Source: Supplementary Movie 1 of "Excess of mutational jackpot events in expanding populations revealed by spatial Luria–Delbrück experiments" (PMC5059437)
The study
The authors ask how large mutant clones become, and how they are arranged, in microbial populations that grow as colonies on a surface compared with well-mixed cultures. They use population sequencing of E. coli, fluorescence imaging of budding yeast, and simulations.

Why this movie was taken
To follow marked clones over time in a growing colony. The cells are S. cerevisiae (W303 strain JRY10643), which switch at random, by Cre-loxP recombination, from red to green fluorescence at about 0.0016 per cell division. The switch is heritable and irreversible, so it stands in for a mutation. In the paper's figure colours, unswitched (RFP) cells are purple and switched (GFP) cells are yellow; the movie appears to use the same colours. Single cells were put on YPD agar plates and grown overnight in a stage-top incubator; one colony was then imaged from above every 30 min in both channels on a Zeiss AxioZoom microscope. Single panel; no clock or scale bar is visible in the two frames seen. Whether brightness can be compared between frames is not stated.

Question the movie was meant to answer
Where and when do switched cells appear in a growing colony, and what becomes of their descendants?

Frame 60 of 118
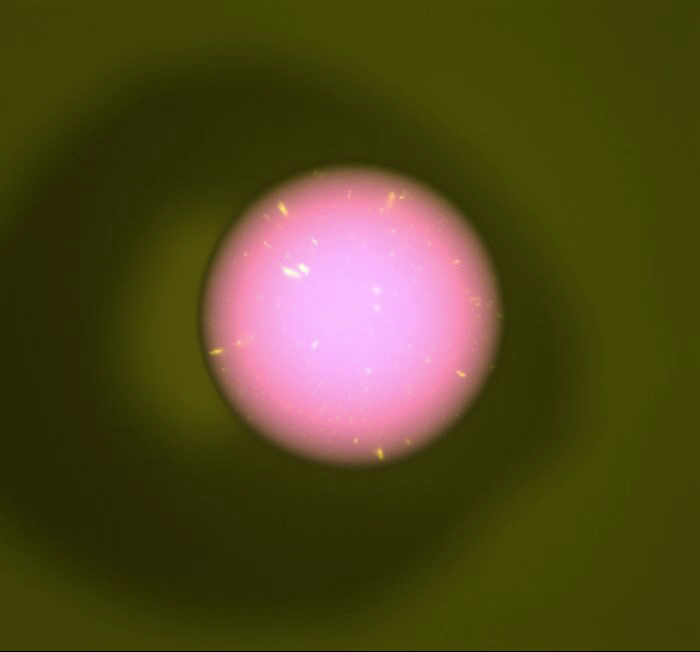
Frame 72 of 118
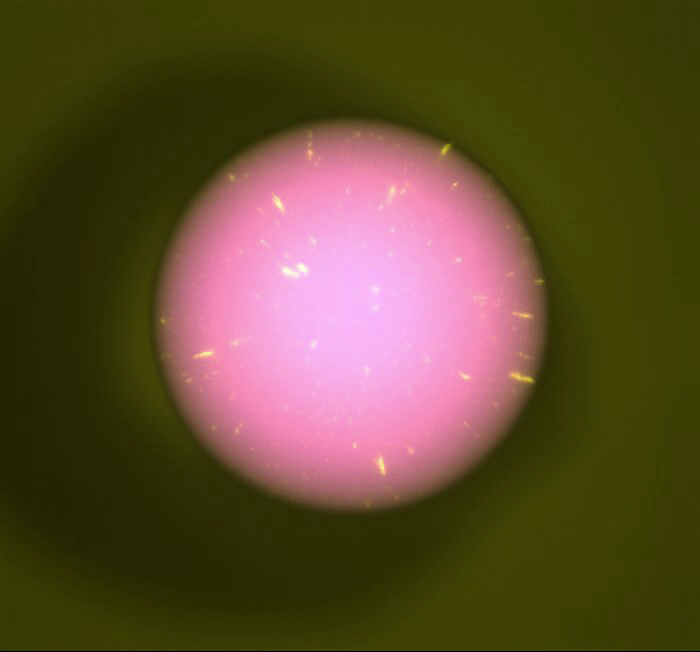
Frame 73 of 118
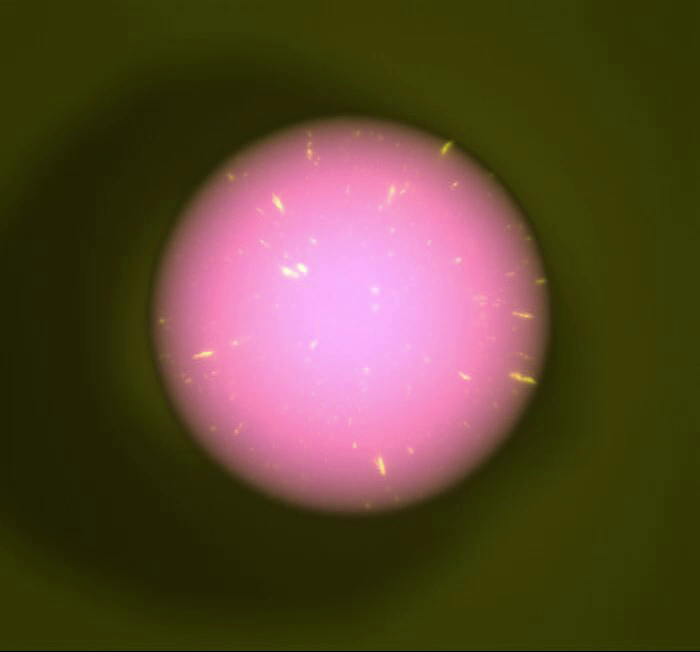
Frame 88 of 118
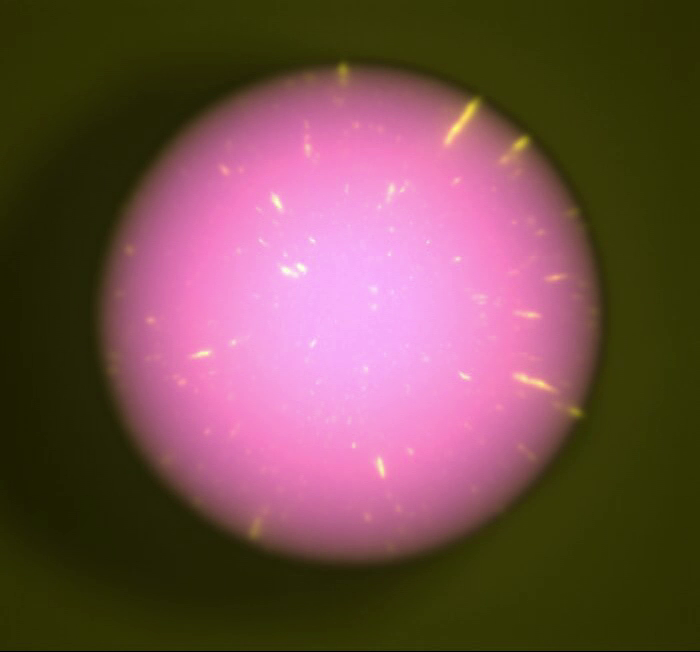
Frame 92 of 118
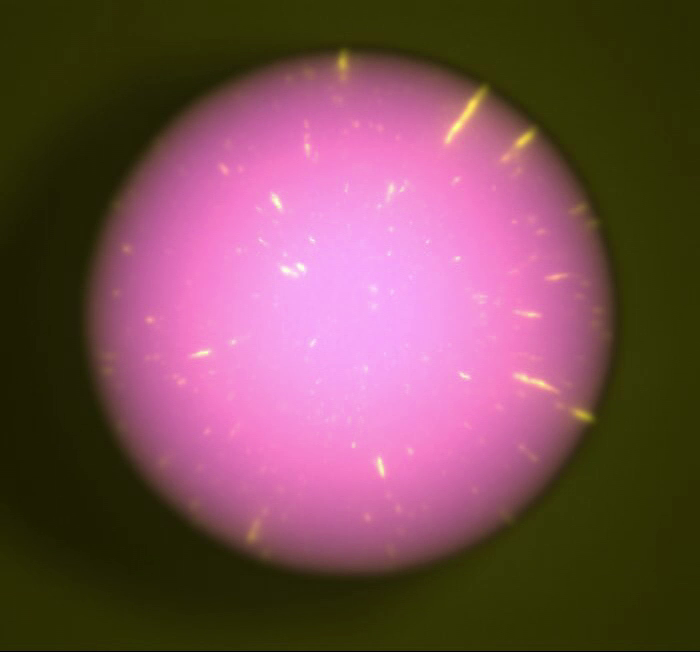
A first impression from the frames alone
Switched clones repeatedly occur as bundles of parallel, separate streaks. Seen: the large inner clone is a close pair. A faint bundle of short parallel streaks lies at the right from about frames 51-67. From about frame 101, three right-edge streaks extend side by side without merging, and a companion appears beside the upper-right clone tip. Known: at about 0.0016 per division, independent switches should be scattered apart from chance. Inference: one switched lineage may be split by wedging unswitched cells or resurface from a hidden layer, or a sub-lineage may carry heritably raised Cre activity. If so, counting patches would miscount mutational events. Chance clustering, given many switches at a long rim, is not excluded.

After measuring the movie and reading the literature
No proof that neighbouring yeast streaks are linked
Switched yeast streaks do lie side by side in one filmed colony, but close pairs number 11 where random placement gives about 10, so nothing shows that one switch makes several streaks, although the rim groups alone are too few to test.

The tests that would settle this, barcoded switches, depth imaging and many colonies, are not available. Whether any group in this movie comes from one switch is therefore untested. What can be asked of one colony is whether streaks lie side by side more often than chance.

Yeast here switch at random and permanently from red to green, so each green streak should mark one event and its descendants. Three of the four groups described are clearly present: three rim streaks about 20 px apart, an upper-right streak with a late neighbour, and a close inner pair. The older faint bundle is a few spots near compression noise.

Across the colony there are 11 close side-by-side pairs among 79 objects, where random angles give 10.3. At the lowest threshold there are 48 among 173, against 48.1. Added split pairs would be found with 96% power at 15% of objects, 67% at 10% and 22% at 5%. So splitting of about 15% or more, at these distances, is unlikely in this colony; rarer splitting is open. The rim streaks alone are also unremarkable, three of 14 within 8 degrees, p=0.35, but that test has only 3-22% power for one to three sister pairs and proves little.

No stem joins the rim strands on their inner side, in four boxes of four. The gaps between strands are slightly brighter than usual, at the 82nd to 88th percentile in three boxes of three. Spilled light could cause that, but a dim link cannot be excluded. Parallel strands do not disprove an earlier split, since radial growth keeps strands apart.

Other results lean the other way. One distance bin is marginally high at one threshold, offset by a shortfall in the neighbouring bin. Streaks restart along the same radius more often than chance at two of four thresholds; cutting a dim streak by threshold may explain this. The inner pair already touches when first seen, so one origin or two cannot be told apart.

The authors' fixed-rate simulation shows similar groups. Fig. 2c,d of the paper show neighbouring or forked-looking streaks without comment, and the passages read contain no clustering test. The parent assay found transient silencing loss, which argues against heritably raised Cre, though red cells within bundles were not tested.

Chance adjacency is the best reading, about 70%. The claimed pattern is not supported. The 343 colony images behind Fig. 2b could limit rare splitting far better.

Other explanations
(1) One lineage split at the surface. For: the inner pair touches when first seen; a forked-looking group in Fig. 2c and a thin strand beside the main sector in Fig. 2d; purple intrusions in simulated sectors. Against: no pair excess, and no stem at the rim. About 15% overall; about 40% for the inner pair alone.
(2) Resurfacing from a hidden layer. For: radial-restart excess at two thresholds; slightly raised signal between strands. Against: gone at low thresholds, as when a dim-then-bright streak is cut by thresholding. No depth data. About 12%.
(3) A sub-lineage with heritably raised Cre. Against: no convincing pair excess from 6 to 80 px; in the parent assay cre silencing was restored in descendants of switched cells. Red cells inside bundles were never tested. About 3%.
(4) Artefact: unlikely for the bright rim strands, which persist and grow over more than 15 frames; likely contributes to the faint inner bundle.

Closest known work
PMC5059437 (opened, passages): same strain and movie; bubbles, sectors, surfing, projection error; no clustering test found. PMC4337651, Dodson and Rine 2015 (opened, passages): nearest prior work on this switching assay; each green sector is read as one loss event at its vertex, short sectors are put down to drift and three-dimensional colony growth, and silencing loss is transient; sector spacing not tested in the passages returned. PMC10958774 (title and opening only): genetic demixing on spherical fronts. Left as new: only a spacing measurement in one colony that finds no excess; no new phenomenon.

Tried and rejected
Uniform and ±30 degree jitter nulls at four thresholds. Rim and annulus scans, with and without a hard-core distance: none significant, but the rim scan proved underpowered, so it no longer carries the conclusion. Lack of convergence was used in the first draft as evidence against splitting; narrowed to 'no visible stem'. Radial-restart test: post hoc and threshold-dependent. Inner pair tracked back, unresolved; some pair of inner clones within 9.5 degrees is expected with probability 0.58 for 6 and 0.94 for 10 clones, by angle only. Octant counts of 18-27 at the lowest threshold show no strong one-sided bias. Colony-centre drift is about 3 px or less once the colony is large.

